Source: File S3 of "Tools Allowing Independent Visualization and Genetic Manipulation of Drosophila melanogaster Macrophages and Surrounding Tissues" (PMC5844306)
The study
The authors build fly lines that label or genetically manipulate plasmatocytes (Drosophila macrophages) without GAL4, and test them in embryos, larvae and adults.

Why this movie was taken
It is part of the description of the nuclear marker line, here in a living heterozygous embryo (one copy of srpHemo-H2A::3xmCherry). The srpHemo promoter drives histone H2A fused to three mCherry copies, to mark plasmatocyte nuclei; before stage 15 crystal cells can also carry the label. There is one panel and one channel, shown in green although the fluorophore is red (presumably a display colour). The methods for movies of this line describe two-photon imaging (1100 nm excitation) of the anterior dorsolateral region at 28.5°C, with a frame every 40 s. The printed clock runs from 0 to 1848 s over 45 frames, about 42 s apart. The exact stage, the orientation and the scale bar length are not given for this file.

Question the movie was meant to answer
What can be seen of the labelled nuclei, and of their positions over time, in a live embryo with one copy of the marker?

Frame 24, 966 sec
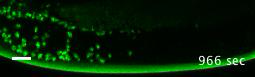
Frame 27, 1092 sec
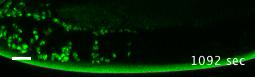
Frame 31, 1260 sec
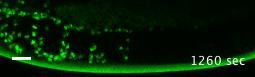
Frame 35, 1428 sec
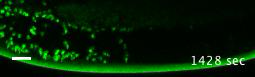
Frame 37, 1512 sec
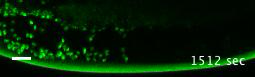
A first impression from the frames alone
Files form across a gap, deliver their front cell, then hold, retreat or refill. Frames: files nearly span a gap, but usually only the front nucleus is lost into the border row while those behind stop midway or slip outward. The third column's near-complete file at 1092 s empties its inner half by 1260 s. The first column's compact file at 1386-1428 s delivers its front and loosens by 1512 s, then regroups at 1764 s. Established: plasmatocytes can repel one another on contact, and in other tissues leading cells can ease the way for followers. Inference: here the leader does not leave a lasting path. The gap may close again, border occupancy may repel followers, or tissue tension may fluctuate.

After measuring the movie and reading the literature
Fly macrophages cross a gap both ways
In one living fly embryo, macrophage nuclei line up at regular crossings between the ventral edge and the yolk side; a follower gets in after a leader in one, a leader turns back in another, and three nuclei move back outward, so the idea that only the front cell of each file gets through does not hold.

Fly embryonic macrophages leave the head and spread along fixed routes, one of them the nerve cord. Here their nuclei form an outer group near the ventral surface, a row along the yolk border, and regularly spaced columns linking the two. The first reader proposed that each file delivers its front cell, after which followers stop or retreat, so that a leader leaves no lasting path.

The tests that would settle the cause, tracking in depth with tissue or cell outlines labelled, cannot be run on this movie. What follows is what the nuclei show in one embryo.

The columns and their filling and emptying are real. Brightness is stable and no frames repeat. I followed each drifting column in kymographs and checked events frame by frame.

The clearest retreat is in the third column. Its lead nucleus advances until 1092 s, then slides outward by about 12 px by 1344 s, bright throughout; a turn-back is scored there in 16 of 16 settings. But this is the leader, which never entered, and its nucleus turned about 9 px from the nearest border nucleus. Contact with a border cell is therefore not shown, though unlabelled cell edges could have met.

In the first column one nucleus reaches the border at about 1428 s and a second by 1638 s; a third stalls and backs out. In the second column three nuclei advance in file; the first arrives, and the next two are lost within about a nuclear width of the border. So neither of the reader's two examples delivers only its front cell, though stalled followers do exist.

Three nuclei also travel outward from the border's edge, in two of four columns. In the fourth column one such nucleus meets an incoming one at 1386 s and they end on opposite sides. Their left and right positions suggest passing; a bounce is not excluded at 42 s intervals.

Against this, automatic counts find outward crossings in only 4 and 3 of 16 settings in those columns, and two first-column arrivals in only 1 of 16, with a border line badly placed for that column. My reading rests on kymographs and eye-checked frames.

The simplest account is individual, reversible movement through narrow passages, perhaps the cord's midline pores where macrophages have been described; that location is inferred. Contact repulsion is established in these cells and may contribute. The source paper uses this movie only to show that one marker copy suffices for live imaging; its stills, in Figure S1, were not available, and Figure 1 does not show these columns. I judge this a modest case of known macrophage movement, with the leader/follower rule unsupported.

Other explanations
1. The path closes after each leader (first reader). Against: a follower reaches the border in the first column, and the third-column reversal is by the leader itself. For: in the first column the third nucleus does stall and back out, and second-column followers are lost just short of the border. About 0.1 as a general rule; gap width was not measurable.
2. Contact repulsion. For: established in these macrophages. Against: the clearest reversal occurs with nuclei ~9 px from the border row, and the one opposed pair keeps its left/right sides, which favours passing. Cell edges are unlabelled, so contact with a border cell or the cell behind is not excluded. About 0.3 as a contributor.
3. Fluctuating tissue tension. Untestable here. About 0.15 as a contributor.
4. Focus or projection: retreating nuclei are different cells. Against for the third column: steady brightness and a continuous path. Still possible in the first and second. About 0.15.
5. Diversion to dying cells. No marker; cannot be judged.

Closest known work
Nearest opened: PMC7428013 (passages): a legend describes macrophages in midline pores spanning the nerve cord. Probably the same route; no movement in the passages read. What is left as new is only the two-way movement, in one embryo.
PMC4398973 (passages): these macrophages repel one another on contact, stages 14-16, ventral surface, cytoskeleton labelled. Same cells and reversals; different place and evidence.
PMC4194352 (passages): review; a channel opens as macrophages advance along the cord. Route is along, not across.
PMC8735623 (passages): tracks macrophages along the inner edge of the cord and times first entry into the germband; no shuttling in the passages read.
PMC9271085 (read in full): commentary on Akhmanova et al. 2022; a pioneer waits, enters the germband, others follow in a stream. Different tissue.
PMC5695906 (passages): routes and laminin deposition; background.
PMC2830251 (first 12,000 characters): imaging protocol, midline then lateral migration.
Evans et al. 2010, Davis et al. 2012 and Akhmanova et al. 2022 were seen only as citations, not opened.

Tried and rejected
Leader versus follower success rates from automatic tracking: tracks were short (median 4 frames, 488 fragments) and counts changed with settings, so no rate is claimed. The automatic entry test used one fixed border height per column and is unsuitable for the sloping border of the first column. Automatic outward counts (zero in most settings) missed journeys plain in the kymographs, so they neither prove nor disprove exits. Nearest-neighbour following of the third-column leader is trusted only to about frame 33-36; it then jumps (peak 204 to 66). A check failed and was rerun as 39. Searches found no paper on reversals or two-way movement here, but cover only open titles and abstracts.

